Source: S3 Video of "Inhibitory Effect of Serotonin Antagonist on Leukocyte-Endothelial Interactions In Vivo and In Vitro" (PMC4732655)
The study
The authors test whether sarpogrelate hydrochloride (SRPO), a drug that blocks the serotonin receptor 5-HT2A and is used against platelets, affects how white blood cells (leukocytes) interact with the vessel lining. They work in mice on a rich diet and in cultured human cells.

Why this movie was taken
It is one of three intravital movies, one per group: normal chow, high-fat high-fructose diet with vehicle, and the same diet with SRPO. This one is the diet + SRPO group: a male C57BL/6 mouse given a 20% fat, 1.25% cholesterol diet with 30% fructose in the drinking water, and daily intraperitoneal SRPO (5 mg/kg/day), both for 4 weeks from 7 weeks of age. The femoral artery of the anaesthetised, ventilated mouse is filmed by epifluorescence. Leukocytes are labelled with rhodamine 6G (bright in this greyscale image). Single panel, no labels, clock or scale bar. The paper says movies were recorded at 5 frames per second; the playback timing of this file is not stated.

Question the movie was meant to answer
In a mouse given this diet and SRPO, do labelled leukocytes interact with the femoral artery wall, how many, and do they move or stay in place?

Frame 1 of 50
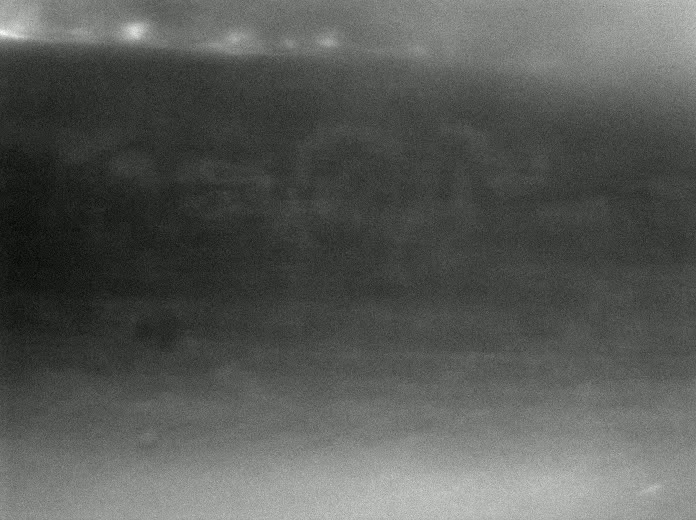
The femoral artery runs through this field as a broad band that is dark, probably because haemoglobin in the red-cell column absorbs light, between brighter surrounding tissue. Its endothelium normally resists leukocyte attachment: arterial flow is fast and shear is high, and resting endothelial cells display few adhesion molecules. In other work, cholesterol-rich diets lower nitric oxide availability and raise selectins, VCAM-1 and ICAM-1, so leukocytes tether, roll and finally arrest through their integrins. Serotonin released by activated platelets can act on 5-HT2A receptors on platelets and vascular cells, and sarpogrelate blocks that signal. The experiment asks whether leukocytes still engage the wall of this diet-fed, treated mouse.

At this moment the artery shows no sharply defined rhodamine 6G-labelled leukocyte over the lumen, only faint, diffuse patches that could be out-of-focus cells or uneven wall tissue. A few bright bodies lie along one vessel margin, mostly just on its tissue side; they may be labelled perivascular cells or connective tissue rather than leukocytes attached to the endothelium. Rhodamine 6G also stains other cells with active mitochondria, and platelets. A single frame cannot separate rolling from firm adhesion, and free-flowing cells may be too fast to resolve, so wall interaction appears sparse but remains unproven.

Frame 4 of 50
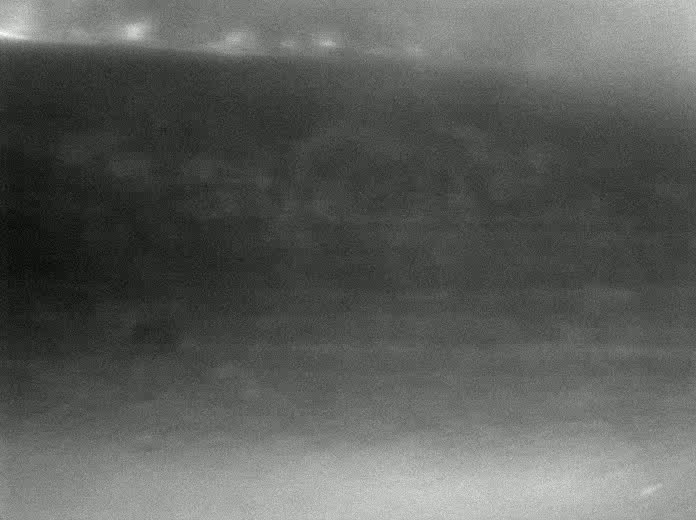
The artery wall gains no visible leukocyte over these few frames: no labelled cell appears, rolls along the endothelium or arrests. The bright bodies along the tissue side of the margin hold their positions and spacing. This fits resident perivascular or connective-tissue cells, although firmly attached leukocytes would also stay still.

The faint patches over the lumen also keep their places, so they are not cells carried in the free stream. They probably belong to the overlying wall, with out-of-focus adherent cells as a weaker alternative. Faint streaks parallel to the vessel axis differ from frame to frame. They may be labelled blood cells smeared by fast arterial flow during each exposure, but they are close to the noise and give no flow direction.

Such a short interval cannot show whether 5-HT2A blockade is responsible for the quiet wall, since rolling or capture could be infrequent.

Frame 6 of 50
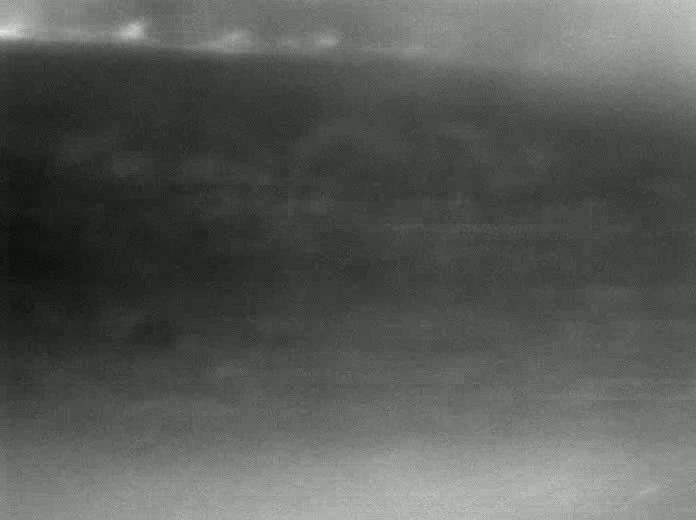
The endothelium still captures no visible leukocyte. No discrete labelled cell appears on the wall, rolls along it or leaves it, and the bright bodies beside the margin keep their order and spacing. The faint patches over the lumen stay put too, though they look softer, so they still behave like wall structure or immobile cells rather than rolling ones.

A faint, thin streak now lies along the mid-lumen, where none was clear two frames earlier, while the earlier streaks have faded or changed. This slightly favours labelled cells or platelets carried in the stream and smeared during the exposure. A rolling leukocyte moves far more slowly than the blood and should reappear as a compact body farther along the wall. The streaks remain close to the noise, however.

The tissue beyond the opposite margin dims while its bright spot stays in place, so this is probably a focus or exposure change and not evidence of arterial widening.

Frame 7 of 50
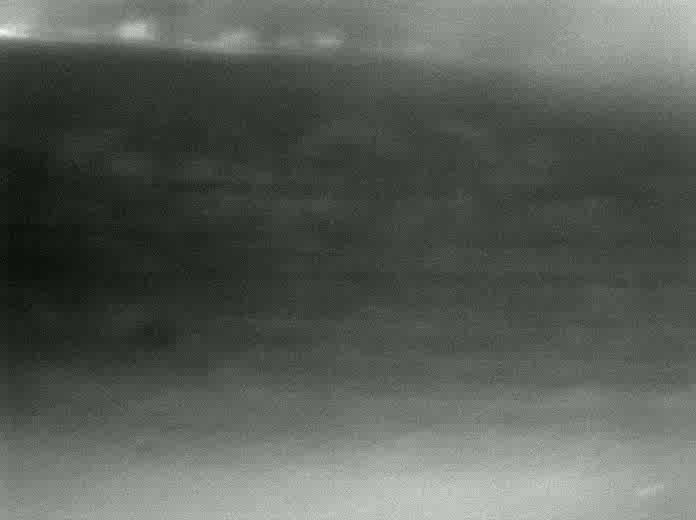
The endothelium still holds no newly captured leukocyte. No compact labelled cell appears on the wall or moves along it, and the bright bodies beside the margin keep their places, as resident tissue cells or firmly arrested leukocytes would.

The thin mid-lumen streak is gone, and no compact cell has taken its place farther along the vessel. A slow roller would probably still be in view, so if the streak was a real cell or platelet, it was carried off by the stream. It was so faint that it may have been noise, and it cannot count as evidence of leukocyte traffic.

The tissue beyond the opposite margin brightens again while its small bright spot stays put. This quick reversal supports a change in focus or exposure, perhaps from pulse or ventilator motion, and argues against a lasting change in arterial diameter.

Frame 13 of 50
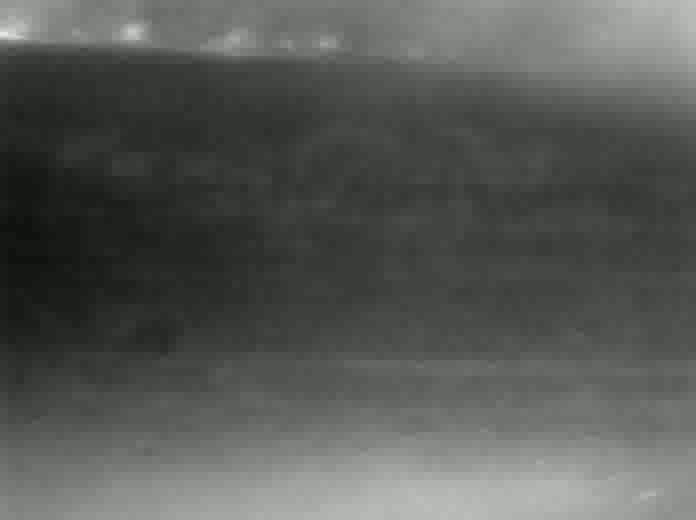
The endothelium still captures no visible leukocyte across these six frames: no compact labelled cell lands, rolls or detaches. The bright bodies beside the margin keep their order and spacing, and the small one now distinct between the two farthest along was probably blurred before, not newly recruited, because its neighbours sharpen with it. These bodies and the spot beyond the opposite margin shift slightly together, as expected if pulse or breathing moves the whole artery rather than cells crawling along it.

The patches over the lumen stay in place too, which strengthens the case for fixed wall structure, though out-of-focus arrested cells remain possible. Long, thin streaks along the vessel axis come and go, including one near the opposite margin now. They could be labelled cells or platelets swept past by fast flow, but this frame is coarsely compressed, so this one may be an artefact. None leaves a slow-moving cell behind, so rolling remains undetected.

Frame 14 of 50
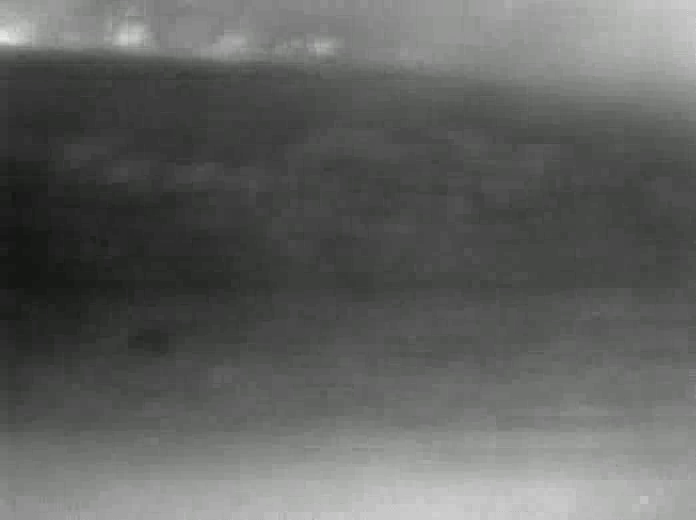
The endothelium captures no visible leukocyte in this interval; instead, the artery and its surroundings shift slightly as one piece. The bright bodies beside the margin, the spot beyond the opposite margin and a small dark patch over the lumen all move by a similar small amount in the same direction, probably from pulse or ventilation. Cells rolling along the wall would move relative to these landmarks, and none does.

The faint patches over the lumen become easier to see and seem to follow this shift, so they are probably attached to the wall. Whether they are wall texture or out-of-focus adherent leukocytes remains open. The bodies beside the margin look broader and blurrier, more likely from a focus change than from leukocytes spreading. Because the spot beyond the opposite margin moves with the near side, the brighter tissue there is not good evidence of vessel narrowing.

The streak near that margin has gone without leaving a compact cell, so it does not count as rolling.

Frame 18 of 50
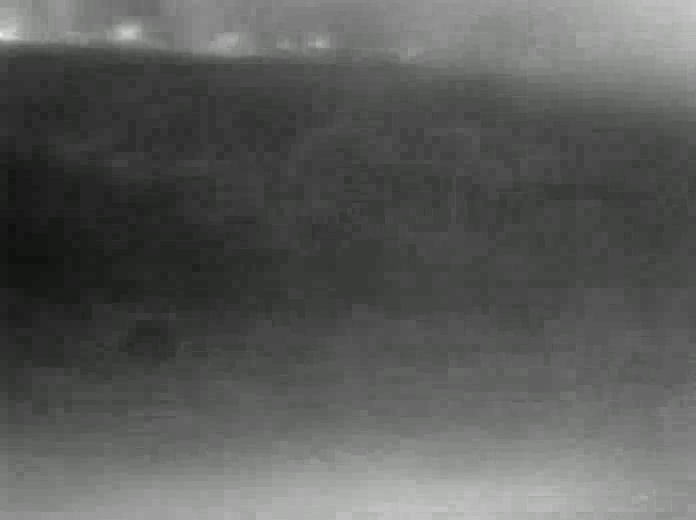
The endothelium still captures no visible leukocyte, but labelled material is moving beside the artery. In the tissue beyond the near margin, two soft bright zones with a darker gap between them drift steadily along the vessel axis, past bright bodies that hold their order and spacing. Focus or exposure changes would not carry brightness in one direction, so these are probably defocused labelled cells or groups of cells moving in a neighbouring vessel, perhaps the femoral vein. The body that looked broad four frames ago is crisper, partly because the haze behind it has moved on.

The fainter body farther along the margin was already dimly present, so it is not a new arrival. A faint axial streak crosses the near half of the lumen one frame earlier and is gone, leaving no slow cell; it could be a fast free-flowing cell or artefact.

The patches over the lumen nearly vanish together without displacement, which suits focus or coarse compression and not detachment. The tissue beyond the opposite margin dims while its spot barely moves, so widening is not established.

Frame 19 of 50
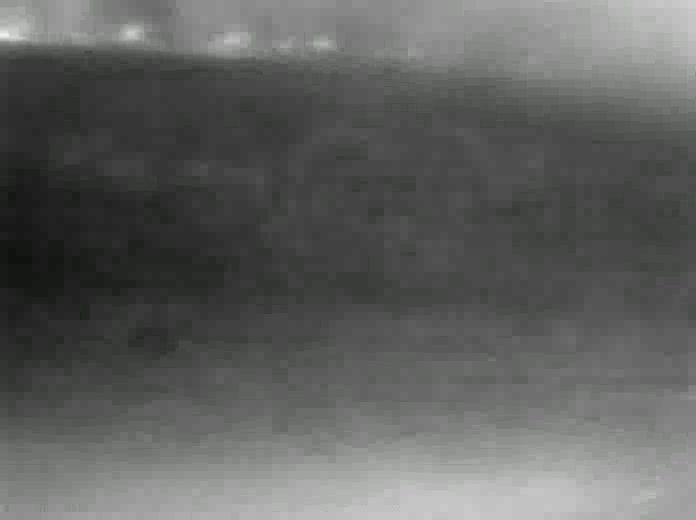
The endothelium captures no visible leukocyte over this single frame step: no compact labelled cell lands, rolls along the wall or detaches. The bright bodies beside the margin and the darker patch over the lumen shift very slightly together along the vessel axis, so the artery is probably being nudged by pulse or ventilation rather than carrying rolling cells.

The faint patches over the lumen partly return in their old positions relative to the margin bodies. Their near-disappearance one frame earlier was therefore a loss of focus or image detail and not detachment, since newly arriving leukocytes would be unlikely to settle in the same places. They remain fixed wall texture or out-of-focus arrested cells.

The tissue beyond the opposite margin brightens again while its small spot barely moves. This reverses the apparent widening seen one frame earlier, so it gives no evidence that the artery changed diameter.

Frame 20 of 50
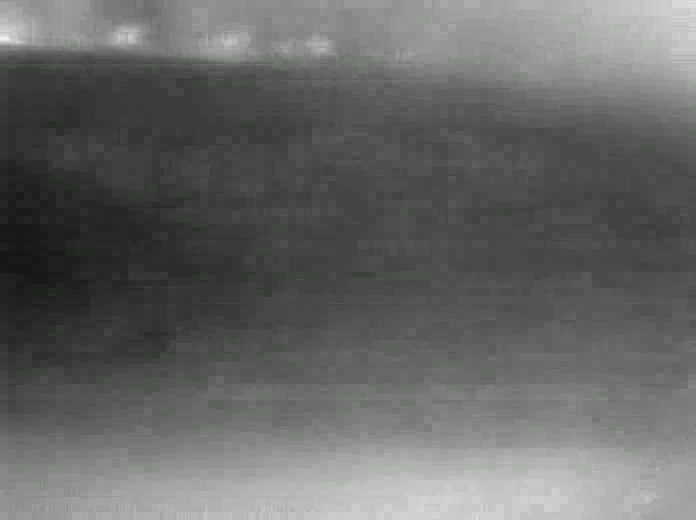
The endothelium captures no visible leukocyte over this single frame step, and none rolls or detaches. The bright bodies beside the margin keep their order and spacing while they blur and move very slightly toward the lumen together with the vessel edge. The small spot beyond the opposite margin does not detectably follow across the axis, so this could be a slight pulse-driven change in diameter or a tilt of the near side. The movement is under 1% of the vessel's width in a blurred frame, too little to call constriction.

The patches over the lumen lose definition again, as does the faint body farthest along the margin. This loss across separate structures fits defocus and coarse compression, and is not evidence that adherent cells let go. The darker lumen patch is also harder to use as a landmark. The part of the artery nearest the opposite margin changes only in fine blocky texture, with no compact cell to follow. Weakly labelled or fast cells could be missed in a frame this soft, so it adds little evidence that the wall is free of leukocytes.

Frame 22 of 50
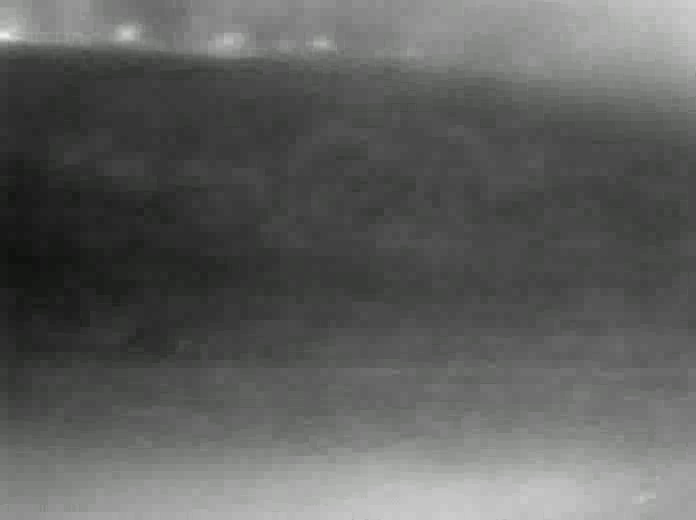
The endothelium again captures no visible leukocyte, and the structures lost to blur in the last note come back where they were. The bright bodies beside the margin sharpen in unchanged order and spacing, the faint one farthest along is visible again, and the darker lumen patch regains definition. Cells that had let go into arterial flow would not return together to their old places, so the loss was defocus and poor image detail, not detachment.

The near margin and its bodies ease slightly back toward the tissue side, reversing their earlier shift toward the lumen. This fits the artery being rocked by pulse or ventilation and weakens any reading of constriction.

The patches over the lumen also reappear, now with faint curved texture between them that stays put over consecutive frames. Curved, fixed texture favours wall or overlying tissue over separate rounded leukocytes, though it is near the noise. Near the opposite margin only blocky brightness changes, with no cell to follow.

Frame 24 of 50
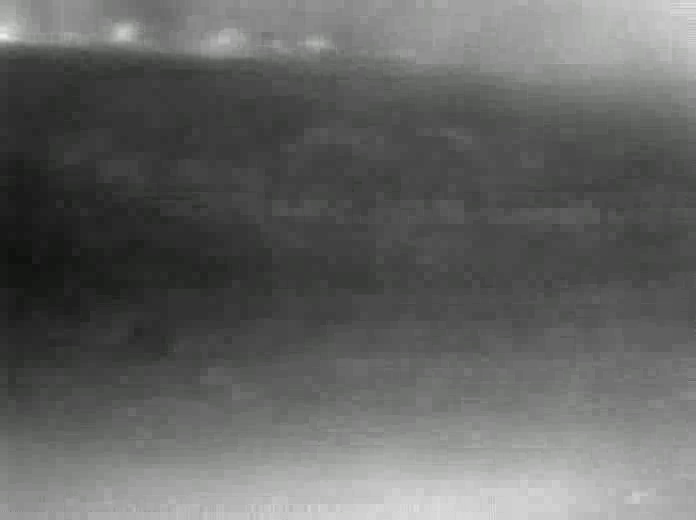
The endothelium still captures no visible leukocyte, but blood-borne cells may have crossed the field. A broken, faint streak now runs parallel to the vessel axis through the mid-lumen, spanning nearly half the visible artery, and was absent one frame earlier. Fixed wall texture would not appear so suddenly. A rolling leukocyte would look compact and advance gradually, so one or more labelled cells or platelets smeared by fast flow fit better. This is among the clearer streaks so far, yet its edges follow the coarse compression blocks, so it may be partly or wholly artefact. A single frame gives neither speed nor direction.

The bright bodies beside the margin keep their order and spacing. They and the spot beyond the opposite margin shift slightly the same way along the axis, probably because pulse or ventilation moves the artery, so this is not crawling or rolling. Patches over the lumen persist near their earlier places, still most like wall texture.

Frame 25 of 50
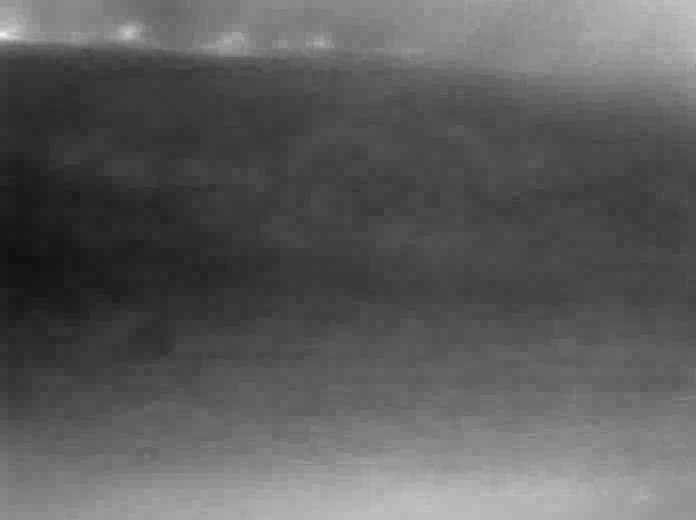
The endothelium still captures no visible leukocyte. The mid-lumen streak vanishes within one frame step and leaves no compact cell along its line. A rolling leukocyte, slowed by repeated selectin bonds, would probably still be in view, so any real cell or platelet was carried away by the stream. Compression artefact explains the disappearance equally well, so the streak is not firm evidence of traffic and says nothing about adhesion.

The bright bodies beside the margin keep their order and spacing while they, and apparently the fading spot beyond the opposite margin, shift slightly the same way along the axis. The artery is therefore probably still being moved by pulse or ventilation. Faint patches and curved texture over the lumen persist near their old places, again favouring fixed wall or overlying tissue, though defocused arrested cells remain possible.

The tissue toward the opposite margin dims diffusely without a clear edge moving outward, so this does not show arterial widening.

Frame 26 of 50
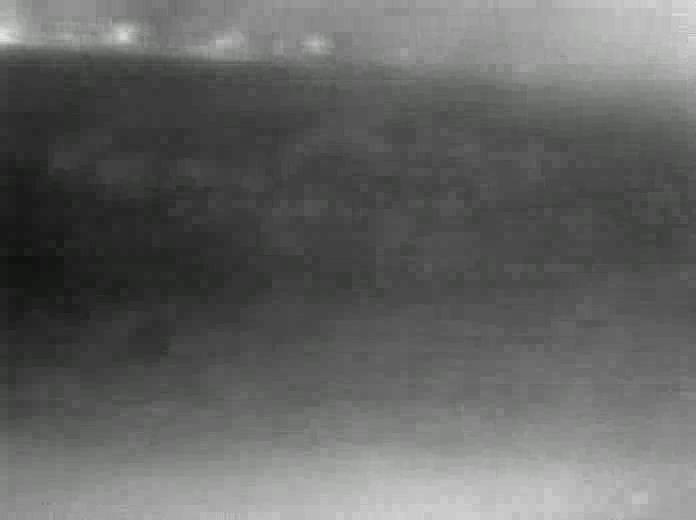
The endothelium still captures no visible leukocyte over this single step; the artery moves slightly as a unit. The bright bodies beside the margin, the patches over the lumen and the darker fixed patch all shift a little in the same direction along the axis, and the spot beyond the opposite margin barely follows. A rolling leukocyte would advance past these landmarks, so pulse or ventilation probably moves the vessel.

The small body between the two farthest bright ones fades, while the faint one beyond them becomes clearer. Neither has a visible path into or out of its place, and both have come and gone with image quality before, so this is not detachment or arrival.

Small, slightly brighter specks appear in mid-lumen, but they follow a newly coarse block pattern and cannot be counted as cells. The patches that travel with the wall remain most like wall texture, with defocused arrested leukocytes still possible.

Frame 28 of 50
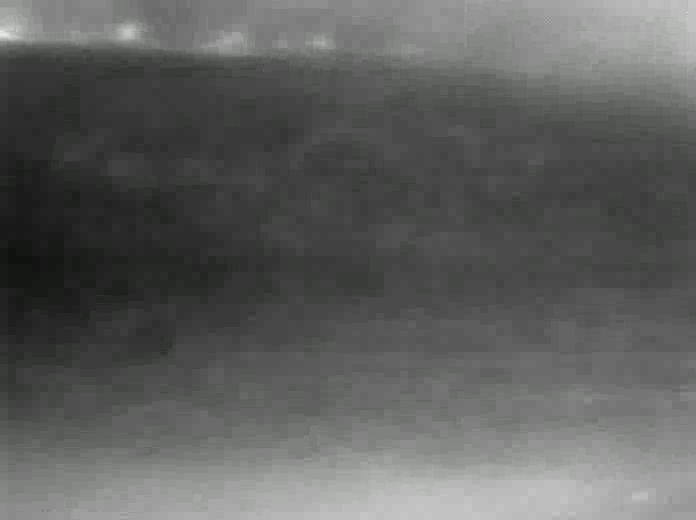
The endothelium still captures no visible leukocyte: over these two steps no compact labelled cell lands, rolls or detaches. The small body between the two farthest bright ones along the margin, which had faded, is visible again in its old place. This supports the earlier reading that it was blurred rather than lost, since a leukocyte that had let go would have been swept downstream.

The mid-lumen specks of the last note disappear as the coarse blocks smooth out, leaving no cell to follow, so they were probably artefact. The faint patches and the curved texture over the lumen persist as the image clears, again favouring wall or overlying tissue, with defocused arrested leukocytes still possible.

The bright margin bodies keep their order and spacing while shifting slightly along the axis and toward the tissue side. The spot beyond the opposite margin moves across the axis the same way by a similar amount, so pulse or ventilation probably carries the whole artery, with no sign of widening.

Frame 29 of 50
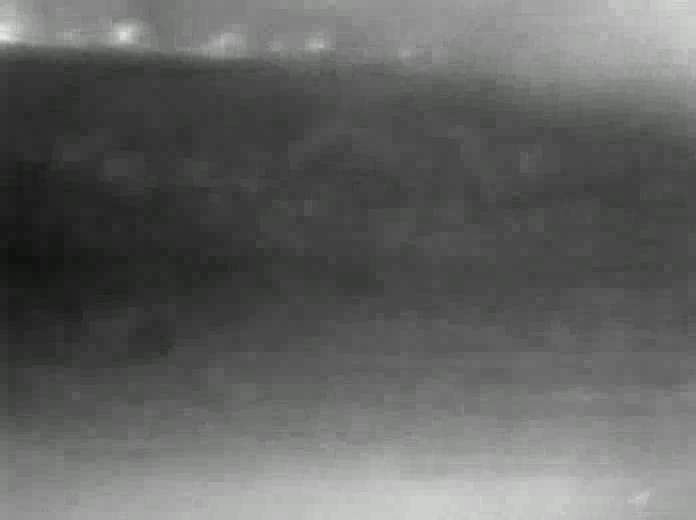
The endothelium captures no visible leukocyte over this single step, and no labelled cell rolls along it or lets go. The bright bodies beside the margin keep their order and spacing but look crisper, and the faint one farthest along tightens from a smear into a small compact body in the same place. It was already there, so this is better focus or image detail, not a leukocyte arriving.

The patches and curved texture over the lumen sharpen slightly in their old positions too, including a small patch toward the far end of the artery. Their persistence shows they are immobile, but rounded patches could still be arrested leukocytes out of focus, as well as wall texture.

Toward the opposite margin only blocky brightness changes, with no cell to follow, and the spot beyond it changes shape slightly without clearly moving. Nothing here indicates recruitment or a change in arterial diameter.

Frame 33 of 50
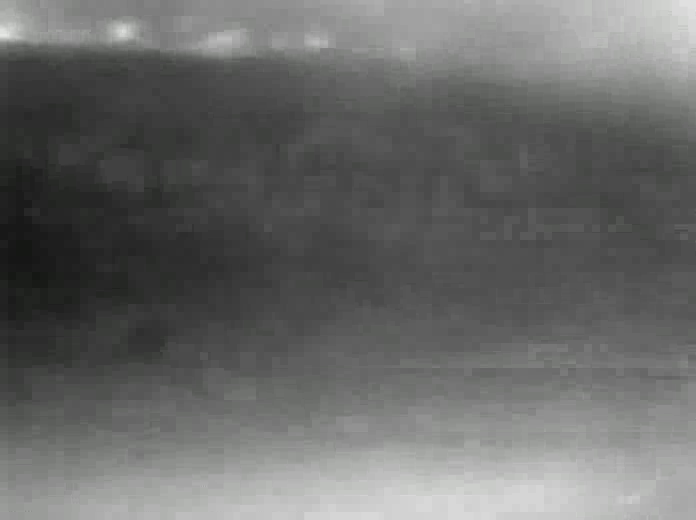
Blood-borne cells probably sweep through the artery without engaging its wall: the endothelium still captures no visible leukocyte. One frame after the last note, a thin streak runs parallel to the vessel axis along about three-quarters of the visible artery, between mid-lumen and the near margin. It is gone one frame later, leaving no compact cell. Now shorter, broken streaks lie in mid-lumen and nearer the opposite margin. At arterial speeds, a labelled cell could cross much of the field during one exposure, whereas a selectin-tethered roller should stay compact and reappear downstream. The long streak modestly strengthens the case for free-flowing cells or platelets, but coarse blocks accompany it, so artefact remains possible and counting is unsafe.

Beyond the near margin, a soft bright zone continues its slow one-way drift and has passed the main row of bright bodies. It moves relative to them, so shared vessel motion cannot explain it; defocused labelled cells in a neighbouring vessel remain the likeliest source. The bodies themselves keep their order and jiggle back and forth along the axis, probably with pulse or ventilation. One looks stretched, but focus varies too much to call this leukocyte spreading. The lumen patches persist, still wall texture or defocused arrested cells.

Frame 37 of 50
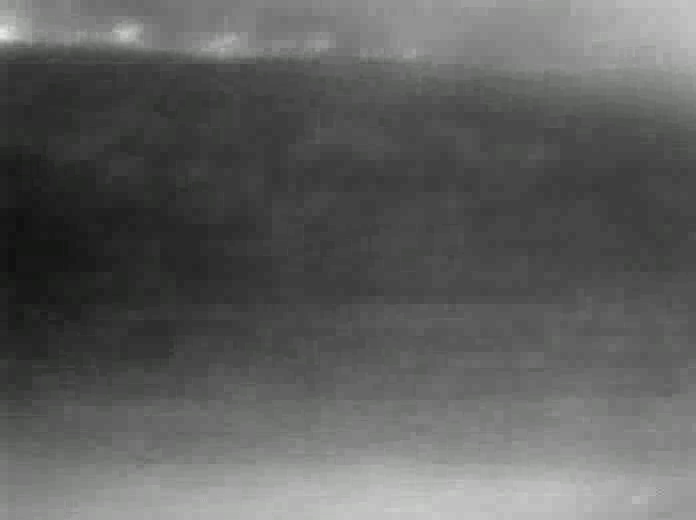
The endothelium still captures no visible leukocyte: no compact labelled cell lands, rolls or detaches over these four frames. The streaks in mid-lumen and nearer the opposite margin fade within one frame step and leave no cell behind. A faint row of dots then returns briefly on nearly the same mid-lumen line as the earlier broken streak. Successive free-flowing cells could share a path, but recurrence so close to the same place also suits fixed texture or compression artefact, so I would now lean less on the broken streaks as evidence of flow.

The bright bodies beside the near margin keep their order but soften, while the lumen patches fade together. That collective loss fits defocus better than adherent leukocytes letting go. The near vessel edge drifts slightly toward the lumen, probably with pulse or ventilation. Tissue toward the opposite margin dims, but its spot shows no matching outward movement, so neither constriction nor widening is established.

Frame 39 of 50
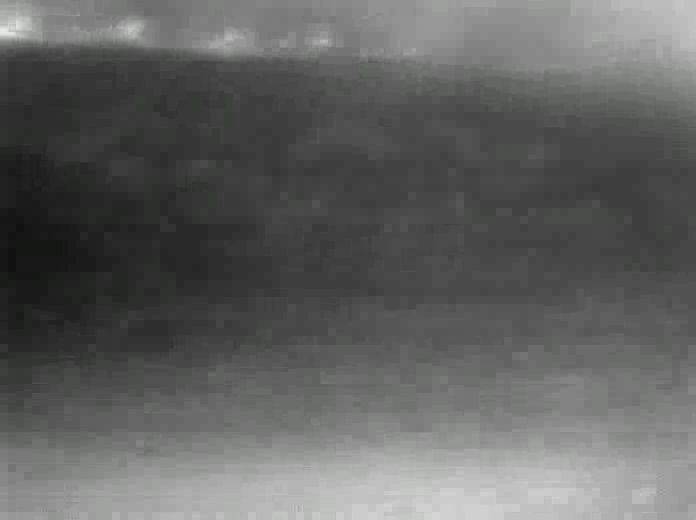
A compact labelled cell now enters the field beside the near margin. One frame ago a bright body appeared at the field's edge, just to the tissue side of the bright structure at that end, and now it has moved clear of its entry point toward the next body in the row, by about one cell width. It was not there before, and the neighbouring bodies do not shift with it, so vessel motion does not explain it. It is the best candidate so far for a slowly moving leukocyte, perhaps rolling, but it travels about one cell width outside the dark lumen edge. It could therefore belong to a neighbouring vessel instead of the arterial endothelium.

Over the lumen, no compact cell lands or rolls. The near vessel edge and its bodies ease back toward the tissue side and slightly along the axis, as does the opposite side, which suits pulse or ventilation better than a change in diameter. The small body between the two farthest along the margin sharpens in place and is not newly recruited.

Short, faint streaks over the lumen give way to scattered specks that cannot be followed as cells. The fixed lumen patches persist, still wall texture or defocused arrested leukocytes.

